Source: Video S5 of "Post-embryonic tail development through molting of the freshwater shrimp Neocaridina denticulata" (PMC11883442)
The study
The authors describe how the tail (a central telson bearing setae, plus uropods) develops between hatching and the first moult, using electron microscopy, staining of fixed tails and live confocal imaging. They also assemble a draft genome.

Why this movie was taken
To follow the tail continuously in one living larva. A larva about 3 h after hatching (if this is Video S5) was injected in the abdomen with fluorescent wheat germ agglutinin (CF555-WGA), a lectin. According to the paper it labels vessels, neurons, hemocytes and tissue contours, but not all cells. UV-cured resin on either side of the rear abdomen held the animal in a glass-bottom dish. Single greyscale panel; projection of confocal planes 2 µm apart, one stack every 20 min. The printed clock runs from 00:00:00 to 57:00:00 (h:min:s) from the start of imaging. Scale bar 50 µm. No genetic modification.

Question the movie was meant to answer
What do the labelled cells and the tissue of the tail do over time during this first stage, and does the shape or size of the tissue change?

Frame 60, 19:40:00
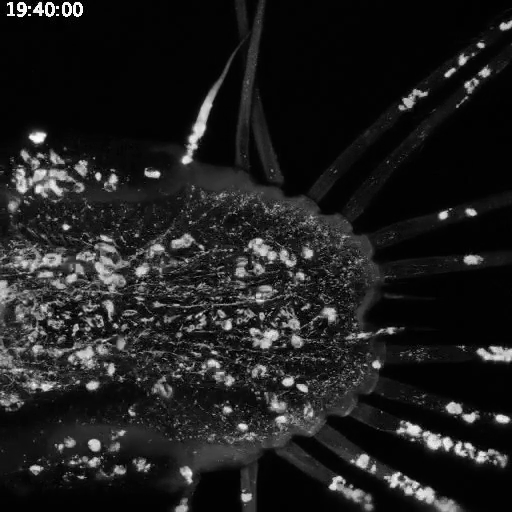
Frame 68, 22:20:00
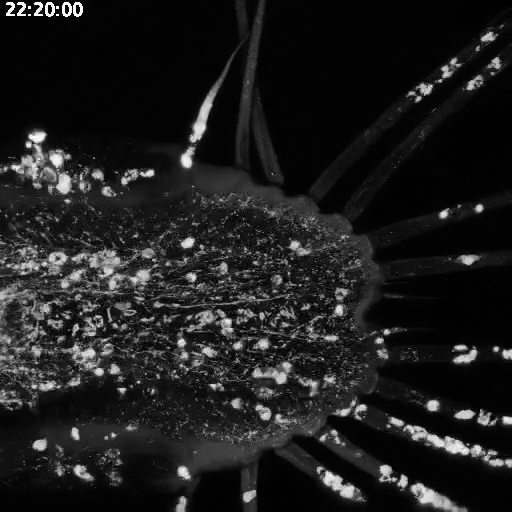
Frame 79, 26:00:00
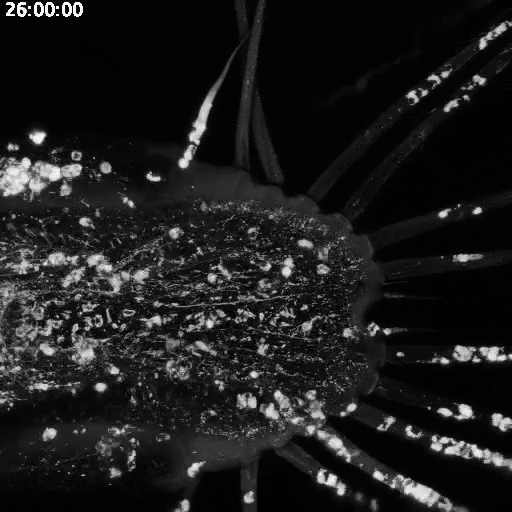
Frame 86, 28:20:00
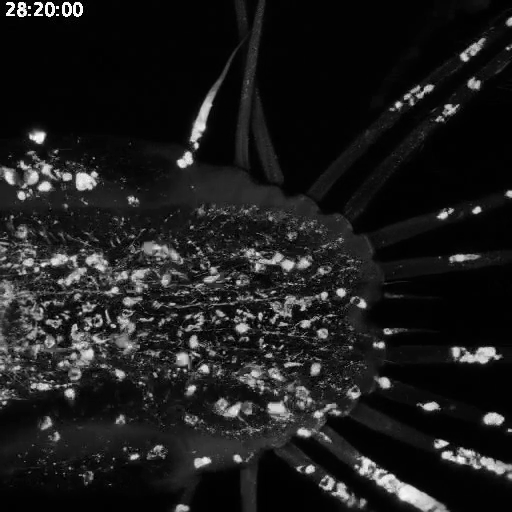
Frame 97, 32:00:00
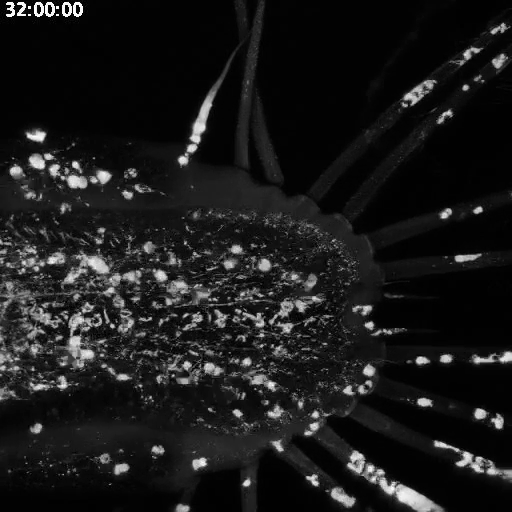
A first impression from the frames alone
Cells appear outside the retreating epidermis soon after a hemocyte crowd runs from the telson into a seta on the same side. Seen: at about 25:20-26:20 a lobed cluster runs almost continuously from the telson into one heavily loaded seta. By 28:20 compact cells lie outside the speckled tissue border beside those setae, and by 32:00 they form a broken row toward the median margin. The opposite flank, where the gap is widest, stays nearly free of them. Established: hemocytes belong inside the epidermis, and the ecdysal space should be sealed from hemolymph. Inference: cells may escape through setal sockets where epidermis is being drawn out of the shaft, so the seal could be locally open during apolysis. One sequence in one animal cannot prove the route. Cells already in the setae could also have moved back into the gap.

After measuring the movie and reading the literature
Blood cells stranded outside a moulting shrimp's skin
Before one young shrimp moulted, living blood-like cells collected between its shrinking tail and its old shell, and at least two of them could be followed crawling out of hollow tail bristles into that gap.

Before a moult the epidermis draws away from the old cuticle and leaves a fluid-filled space. The first reader saw blood-like cells in that space in a shrimp tail and suggested they escaped through the socket of a bristle (seta) after a crowd ran into it. Whether any epidermal seal opened cannot be tested in projected images.

The cells are outside the new tail. When it slips out between frames 169 and 170, labelled cells stay along the old margin and in the shafts, swell and break up. The paper says the same and shows it in Fig S5.

The crowd is real, as one event in one seta. In frames 77-84 cells pour in from the telson: bright area in its shaft goes from 445 to 1322 pixels while the total for all lower shafts and the gap rises from 2877 to 3862. From frame 87 the neck is clear. That the lumen closed is inferred.

The proposed order is wrong for the first cells, which sat at neighbouring sites by frames 64-72. The route is mixed. I asked where the nine gap blobs of frame 97 came from. One was followed down a seta shaft and out into the gap; one probably came from another shaft; two appeared at the crowded base during the crowd, as the reader proposed; one traces to the median notch; four could not be resolved. A further cell left a third shaft by frame 104. So two cells were followed from shaft to gap, by eye, while automatic linking failed. Return from the setae is therefore a seen route, but not shown to be the main one, and direct escape at a base remains possible.

It is not general. In the second animal the same retreat occurs, yet nine of ten sampled frames have no cell in the gap, against seven to nine blobs here. One of two animals, heavy loading on one flank and the authors' caution about injury leave handling as a possible cause. A fixed tail in Fig 1C does show nuclei in setae.

The nearest outside work I opened is the Parhyale paper, which mentions motile cells in this space as data not shown. What is left as new is small: the timing, and movement out of setae, in one animal. It could be settled in the unprojected stacks with an epidermal label at shorter intervals.

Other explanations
(1) Direct escape at a seta base during the crowd (the first reader's route), about 25% as main source. For: 2 of 9 gap blobs appear at the Sd base at frames 81-84, and one bright cell stays just outside from frames 81-82. Against: other margin cells precede the crowd; at least 2 cells came from other shafts; cells inside an intact lumen would look the same in projection.
(2) Injury or handling (resin heat, injection, damaged setae), about 20% as main cause. For: the authors raise it; one flank is loaded from the first hour; 1 of 2 animals only. Against: the moulted tail was normal; nuclei in setae in the Fig 1C fixed tail. It is compatible with either route.
(3) Crossing at the median notch, about 7%. For: 1 of 9 blobs traces back to a cell at the border in frames 82-86. Against: a cell in the gap above or below the tissue would look the same.
(4) Cells really under the epidermis (projection artefact), below 3% for those present at ecdysis, which stay in the cast cuticle.

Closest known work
Nearest: PMC11883442 (the source; keyword passages, all main figures, Figs S3 and S5 opened). Same animal, same cells outside the epithelium, same bursting. Left as new: timing and the movement from seta shafts to the gap (2 cells followed).
PMC5079749 (Parhyale leg regeneration, opened at passages): as the epidermis detaches, 'motile cells, likely phagocytes, can be seen transiently in the space between the exoskeleton and the epidermis (data not shown)'. Same kind of space; differs in being an amputated leg with no route described there.
PMC12334163 (opened at passages): Parhyale imaging up to the moult; no such cells in the passages returned.
PMC4634603 (abstract only, not opened): hemocytes gather beneath the hypodermis at ecdysis, the inner side.
PMC5671992 (abstract only, not opened): phenoloxidase in insect molting fluid; no cells mentioned.

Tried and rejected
Speckle-texture border tracking failed at the lower seta bases. Automatic kymograph followers failed on Sa and were weak on Sb. Backward nearest-neighbour linking lost all 9 gap blobs before frame 76, so shaft-to-gap movement rests on viewing consecutive frames by eye. My earlier statement that no cell could be followed into the gap is withdrawn after that view. Animal 2 post-ecdysis counts were discarded (threshold fell to 6 grey levels). Phalloidin clumps at seta bases at 30 hph were not counted: they may be old seta tissue or sensory processes.

